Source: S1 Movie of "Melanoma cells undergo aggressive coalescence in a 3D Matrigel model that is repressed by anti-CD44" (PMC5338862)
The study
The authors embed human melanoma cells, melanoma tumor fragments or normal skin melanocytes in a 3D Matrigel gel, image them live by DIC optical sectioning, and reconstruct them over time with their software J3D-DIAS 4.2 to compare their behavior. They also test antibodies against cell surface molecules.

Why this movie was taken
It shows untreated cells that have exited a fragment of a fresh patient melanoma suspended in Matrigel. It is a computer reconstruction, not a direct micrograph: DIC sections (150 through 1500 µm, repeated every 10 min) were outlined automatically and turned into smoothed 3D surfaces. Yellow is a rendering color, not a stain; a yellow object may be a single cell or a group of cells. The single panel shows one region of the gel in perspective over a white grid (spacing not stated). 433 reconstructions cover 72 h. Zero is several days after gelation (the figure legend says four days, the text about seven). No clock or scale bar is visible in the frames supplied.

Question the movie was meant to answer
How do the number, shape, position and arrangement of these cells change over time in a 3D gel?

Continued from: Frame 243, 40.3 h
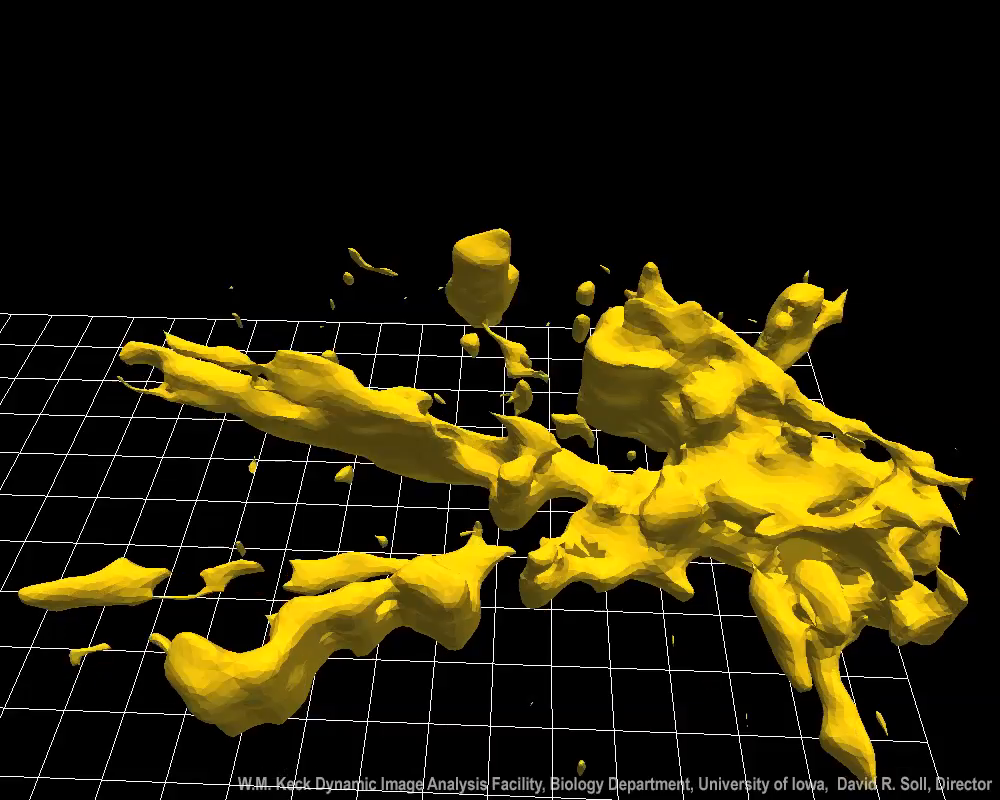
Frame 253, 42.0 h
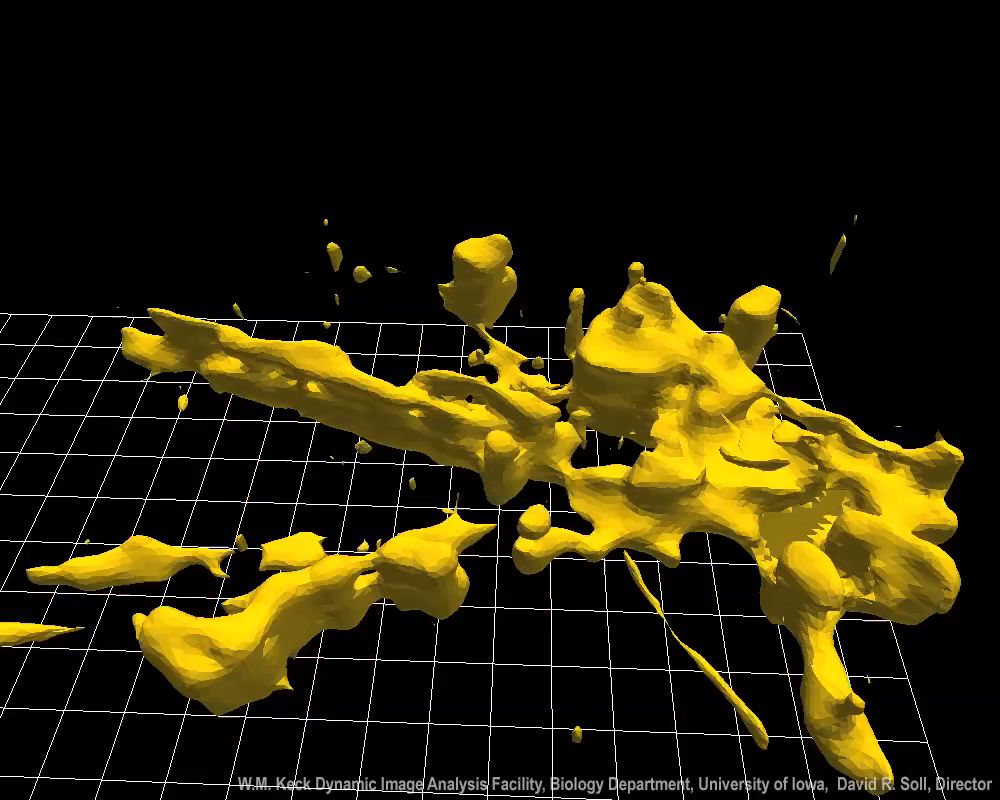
The melanoma cells are forming a new strand from separate bodies, while older junctions thin under strain. In the gel beside the main network, small bodies visible at 41.2 h become two slender spindles by 41.7 h and one continuous filament by 42 h. They probably extended polarized protrusions that met end to end, though thin parts may only now have been outlined. It lies close to the network without clearly joining it.

The long cable's junction, broad at 40.7 h, narrows to a slim contact by 41.2 h, then thickens again by 42 h. Contraction may be stretching the junction while adhesion holds. The recaptured lobe stays attached, but a gap opens behind it, leaving it on a finger-like arm. Small bodies between the far-side group and the cable become a branched bridge.

The near-edge mass pinches in the middle; its pointed tip nearly meets the lobe at 41.7 h, then separates. Its arm fragments briefly rejoin the edge spindle around 41.7 h, but break again.

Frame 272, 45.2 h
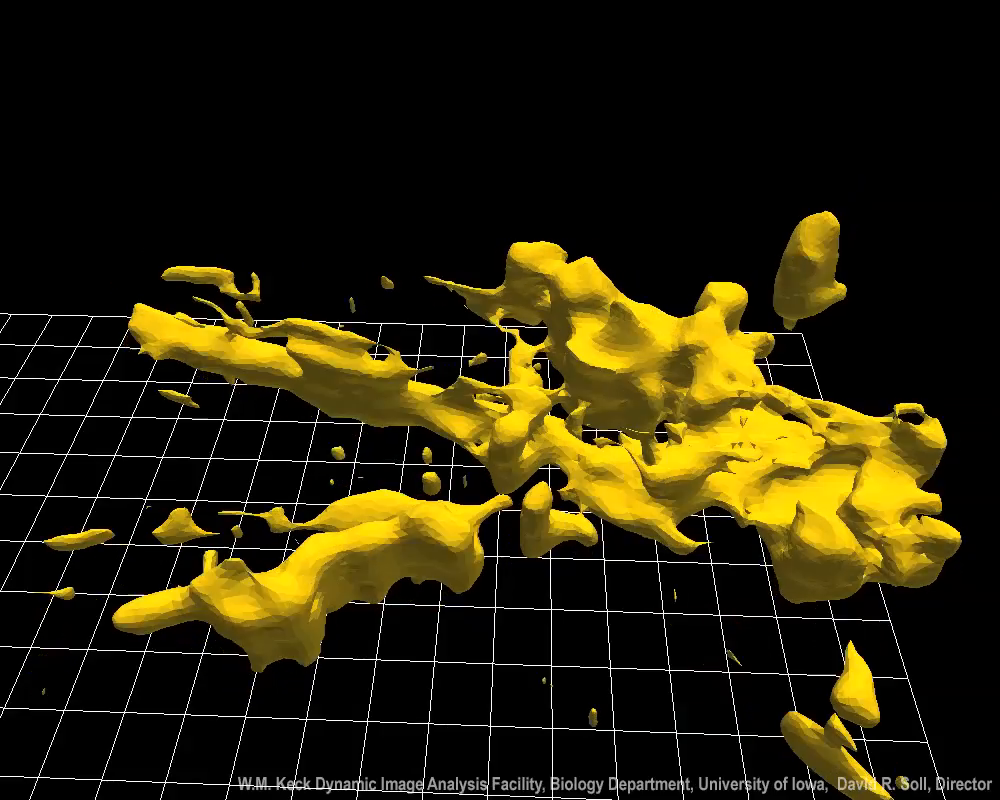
The melanoma cells are enlarging the compact mass by coalescence, while the network's slender outgrowths fail. The isolated far-side group reaches the mass by 43.2 h, narrows to a doubtful contact at 44.2 h, then merges broadly by 45.2 h, probably as adhesion spreads along the first contact and contraction draws the cells together.

The new filament thickens and joins the network by about 43 h, becoming a stout cord at 44.2 h. By 44.7 h it has detached as two spindles lying farther out, and by 45.2 h only pieces remain near the region's edge. Contraction or outward migration may have broken its anchorage. The network's arm beside it also shortens and separates. The near-edge mass's pointed tip appears to touch the recaptured lobe from 43.3 to 43.8 h, but at 44 h the lobe stands free of both mass and network, consistent with opposing tension; later contacts only flicker.

The long cable's junction thins almost to breaking at 43 h but recovers. The near-edge mass regains an arm and closes its pinch, though its outer pieces scatter. An ovoid body enlarges at the far corner, too fast for division, so cells probably entered there.

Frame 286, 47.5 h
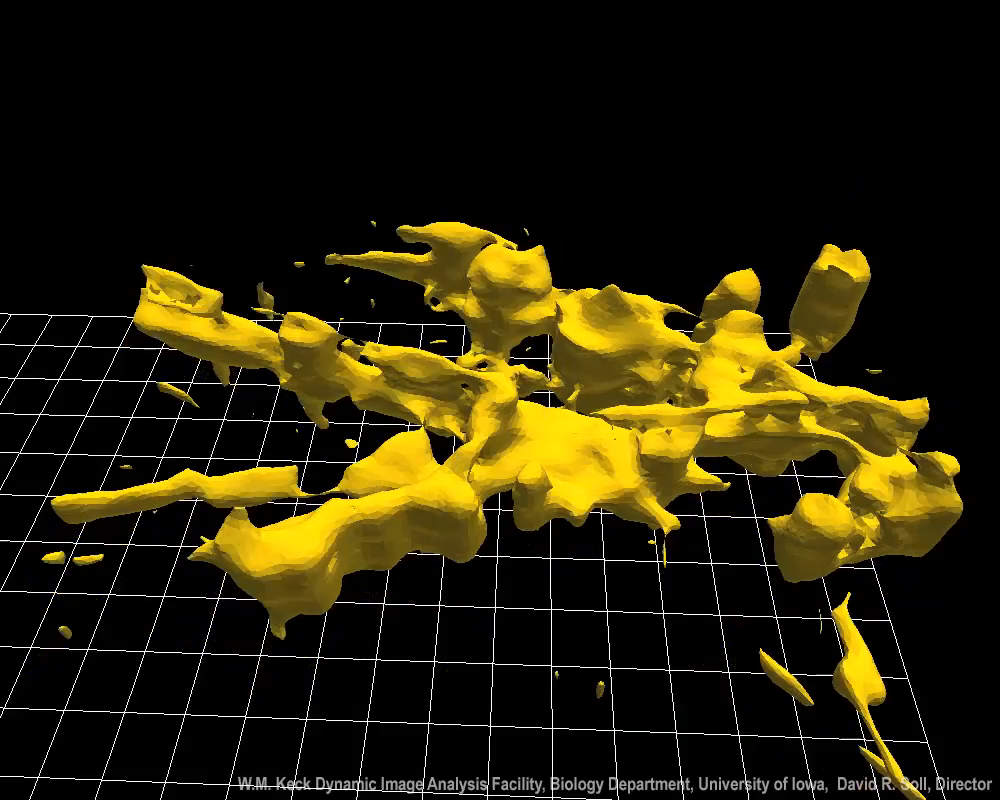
The melanoma cells have now joined the near-edge mass to the main network, closing a gap that earlier contacts failed to hold. The small lobed body between them served as a stepping stone. By 46.3 h the mass's pointed tip reaches it, by 47.2 h it has merged into a broad sheet on the network's flank, and by 47.5 h a stout bridge rises directly from the mass. Protrusions probably found a foothold on the intermediate cells, then adhesion and contraction thickened the contact; missed thin cells may exaggerate the sheet's sudden filling.

Other junctions give way meanwhile. The far-side group and compact mass, broadly merged at 45.2 h, are nearly separated by a cleft at 47.5 h, and the cable becomes notched and perforated, perhaps as tension redistributes. Small bodies beside the cable gather, briefly attach to it by a thread at 46.3 h, then detach and dwindle. The mass's outer pieces align into a long rod, held by only a fine thread.

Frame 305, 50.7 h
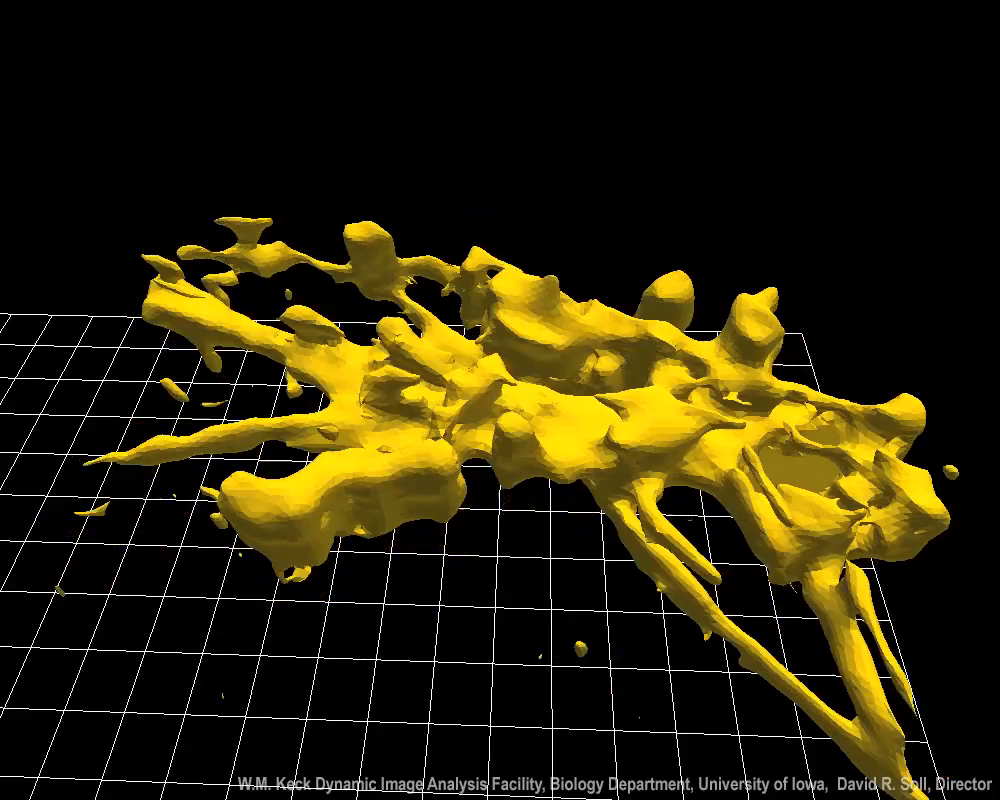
The melanoma cells are closing the spaces between neighboring cords and anchoring new strands from the region's edge. The rod's thread becomes a thick joint by 48 h, making a continuous arm. From 49 h fine spikes cross between this arm and the long cable; a web fills the angle at their base and spreads outward, joining them broadly by 50.7 h. Protrusions probably made the first contacts, then adhesion zipped the cords together. The near-edge mass's stout bridge is no longer distinct, so its junction is now doubtful.

In the foreground gel, spindles lengthen from the region's edge. One joins the network by 49 h, and by 50.7 h two cords connect there and converge at the edge, probably carrying incoming cells. The network's broad opening nearby may be an outlining gap.

Cohesion is uneven on the far side: the ovoid corner body joins the network, whereas the far-side group's outer lobe is drawn out onto slender links, consistent with tension against adhesion.

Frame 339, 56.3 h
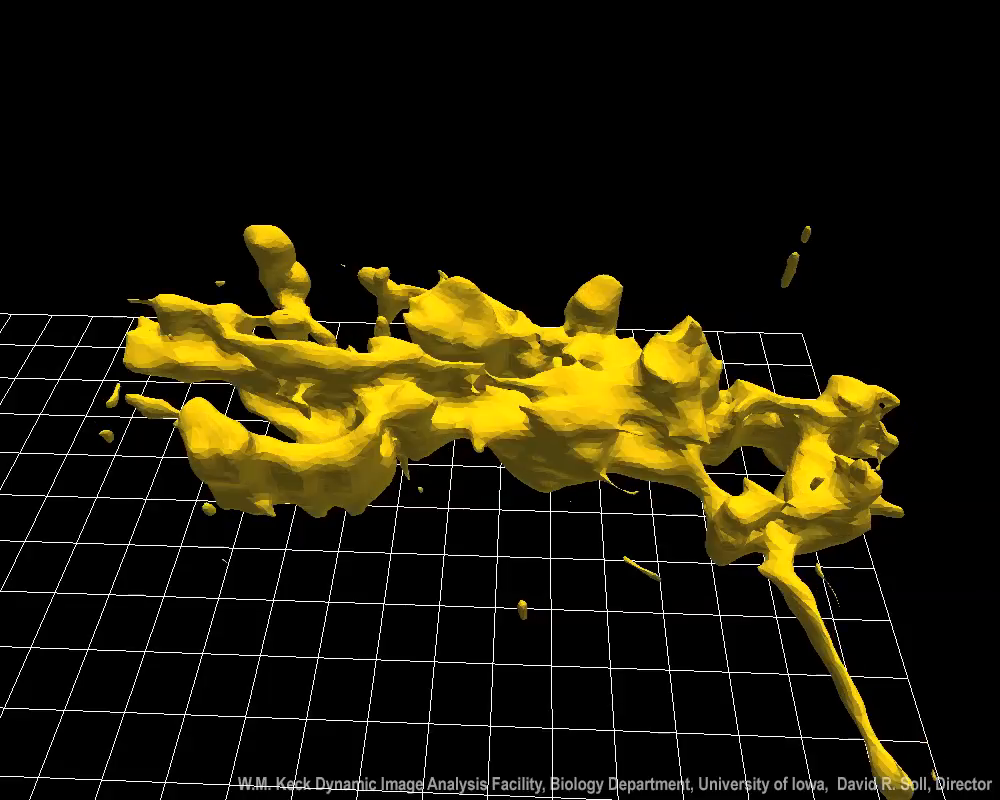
The melanoma cells are now compacting: outlying strands are being taken back into a single aggregate. The foreground cord that ran to the region's edge lets go there by 51.7 h, then shortens steadily to a stub by 54.5 h and ends as a lobe on the network's flank by 56.3 h. This gradual shortening, still anchored at one end, fits contraction and cells moving inward along the cord better than missed outlines. Its neighbor stays anchored at both ends but thins, probably stretched under tension.

The long cable and the adjoining arm also pack side by side into one ridged band by 54.5 h, as lateral adhesion spreads. The near-edge mass, whose junction I doubted, becomes clearly continuous with the network by about 54.5 h.

The network's edge-side end closes its apparent opening by 52.5 h, but a true gap opens by 54.5 h and widens, leaving a loop with one slender limb. The far-side group loses its outer pieces and survives as a stalked lobe, loosely attached at best.

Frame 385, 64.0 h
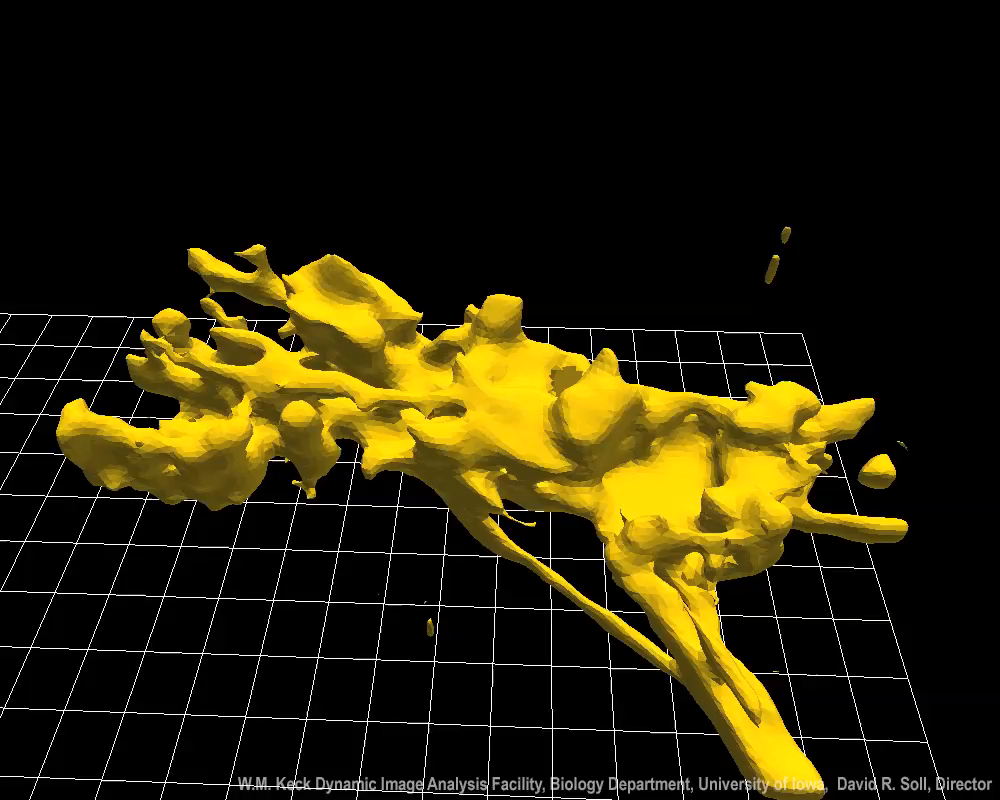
The melanoma cells are rebuilding the aggregate's attachment toward the region's edge, which breaks and is then remade as a tapered bundle of cords. The foreground cord broadens around 58.8 h, thins to a narrow neck by 60.2 h and parts at 60.3 h, leaving a stub on the network and two strands at the edge, as if tension outpulled adhesion. The ends reconnect from 61.3 to 61.8 h, part again, and hold from 62.5 h, with a parallel spindle also reaching the network by 62.7 h. By 64 h the strands have largely merged, probably through lateral adhesion and incoming cells. Another process grows from the network's flank by 60.2 h, shortens, extends again by 61.5 h, is lost by 62.7 h, then spans to the bundle at 63.8 h, suggesting repeated probing before contact holds.

The loop's slender limb snaps by 58.8 h, consistent with tension, but by 61.2 h a smooth sheet fills the gap. The sheet remains through 64 h, though at 61.7 h its near face is open, so outlining may have filled a ring of cells once it closed.

Compaction is not uniform: the ridged band I described frays into fingers with pores. The far-side lobe detaches by 58 h, then is recaptured from about 61 h by an arm of the compact mass.

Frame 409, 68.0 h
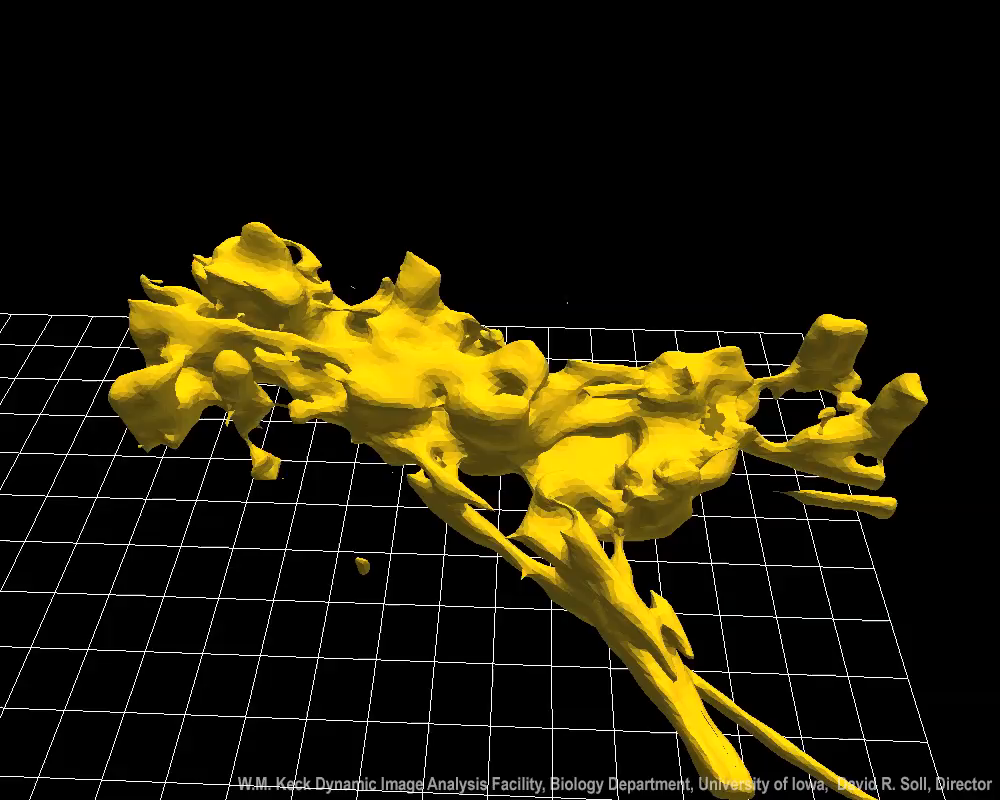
The melanoma cells are consolidating cords side by side while recruiting bodies near the region's edge. The process from the network's flank thickens from about 65.3 h and loses the bundle only briefly, at 65.8 h. The gap between them then closes progressively from the bundle toward the network, to about a third of its 64 h area by 68 h. This resembles zippering: adhesion spreads along neighboring cells as contraction draws them together. A small body beside the bundle lengthens into a spindle from 66.7 h and is attached by 68 h, while another long cord, present from 65.3 h, links the bundle to the edge, perhaps carrying incoming cells.

At the far corner, a new ovoid body comes into view by 65.2 h and joins by a process that thickens from 65.3 h; a neighboring rod holds on by a slim neck. The finger below repeatedly attaches and detaches, ending free.

The opposite end's frayed fingers pack together and its long lobe shortens, consistent with contraction. The sheet vanishes at 67.3 h and returns by 68 h, so outlining probably fills much of it.

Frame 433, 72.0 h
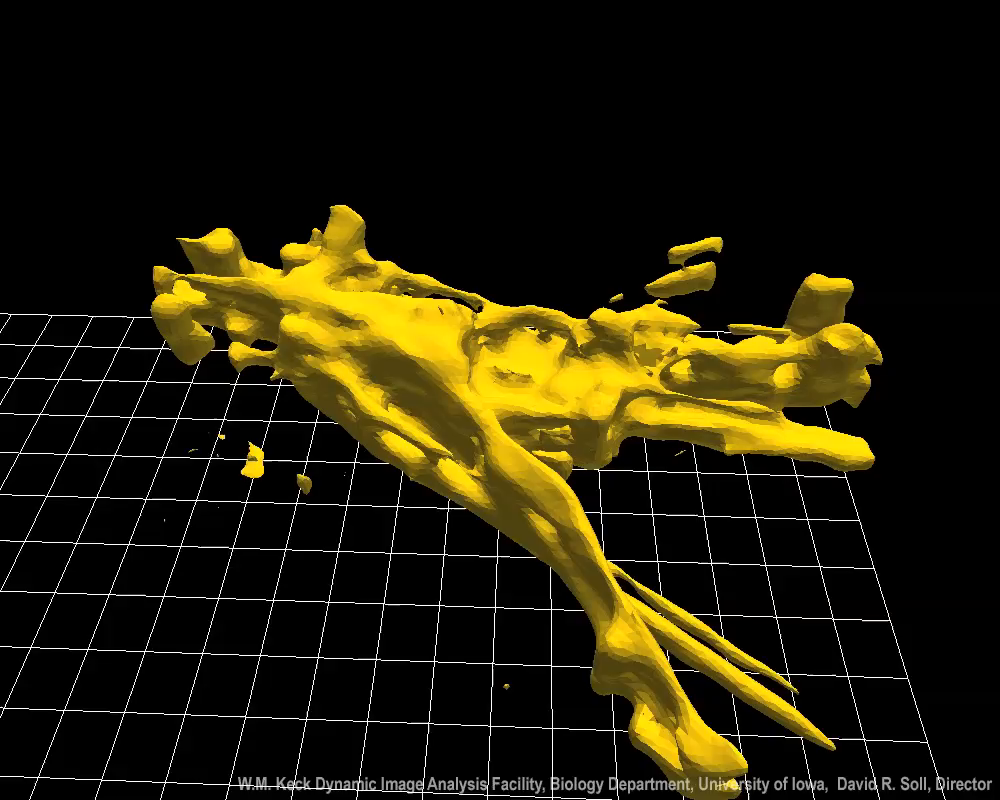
The melanoma cells finish the 72 h by packing their cords into one thick, branched aggregate. Beside the foreground bundle, the zippering I described at 68 h was not one-way: the flank strand pulls partly free by 70 h, then is broadly rejoined by 71.3 h. By 72 h network and bundle form a continuous ridged trunk, whose slits probably mark strands not yet fully joined. Adhesion is probably spreading along neighboring cells while contraction draws them together.

At the far corner, the free finger reattaches by a slim process at 68.7 h and is a stout cord by 69.3 h; beside it, the loop between ovoid body and rod fills in. The opposite end's lobes shorten.

Recruitment continues: a slender body appears beside the long cord at 71 h, lengthens parallel to it as a separate spindle, and joins the bundle by 71.7 h. The cord itself now ends in a tapered tip, suggesting release from the edge. Separate bodies persist, so gathering is incomplete. Overall, dispersed cells have mostly coalesced; division's share cannot be measured here.

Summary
Melanoma cells gather by reaching, adhering, pulling and packing, and many contacts fail before some hold. At 0 h, small bodies and a few larger masses, probably already multicellular, lie apart in the gel. By 2.7 h cells form a thin cable that breaks by 4 h. Links between the foreground group and the groups around the compact mass appear at 12 to 12.5 h and at 21.7 h, but last minutes. By 25.5 h a long cable and broad sheet unite foreground groups. A link between the two main aggregates forms through small bodies by 37 h and directly through a cord from 37.3 h, and it survives repeated thinning. By 50.7 h neighboring cords join, with strands reaching the region's edge. One strand shortens into the aggregate between 51.7 and 56.3 h, while the near-edge mass becomes clearly continuous by about 54.5 h. The other strand breaks at 60.3 h and is remade by 62.5 h. From 64 to 72 h parallel cords pack into a thick branched trunk, with setbacks. Actin-driven protrusion, cell adhesion and myosin contraction probably drive this, but no molecule is labeled. Sheets that come and go within minutes are probably largely outlining artifacts.

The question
The movie answers the question partly. Position and arrangement are clear: separate bodies (0 h) form cables and local networks (25.5 h), which join (37 to 40.3 h), merge further (50.7 h) and end as one dominant aggregate with a few separate bodies (72 h). Shape changes from compact bodies, spindles and branched groups to long cords, then a thick trunk that still carries processes. Distinguishable bodies average about 15 in the first 4 h and still about 14 near 36 h, but only 4 to 5 in the last 4 h, while the largest body's share of the projected area rises from about a third to nearly all. Cell number cannot be determined because cell borders and nuclei are not shown, cells probably enter the region, thin cells may be missed, and bodies in line of sight can look joined. One untreated sample cannot show whether coalescence is specific to melanoma.

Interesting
1. Contacts repeatedly thin, break and re-form, and a cord anchored at one end shortens from 51.7 to 56.3 h. Contraction may be testing adhesion, so that only strong links last. Earlier work on tumorigenic cells in Matrigel saw cell cables contract and pull aggregates together [PMC4366230]. Moderately sure; inward migration could also shorten the cord. Test: cut cords with a laser and measure recoil, with and without myosin inhibition.

2. Spindles facing each other seem to meet end to end (2 to 2.7 h, 41.7 to 42 h). In that earlier work, "probe" cells met end to end after filopodia too fine to reconstruct had made contact, but probes also extended where no neighbor lay [PMC4366230]. Cells here may likewise sense neighbors by thin contacts, secreted signals or matrix strain, or meet by chance. Low confidence. Test: compare protrusion directions with random expectation, track beads in the gel, and block candidate signals.

3. The aggregate gains more apparent volume than the visible scattered bodies seem to supply, often too fast for division. Incoming cells may feed it along edge strands. Fairly sure of the apparent gain, less of its source, since outlining can inflate volume. Test: track labeled nuclei in a wider region, with a division inhibitor.

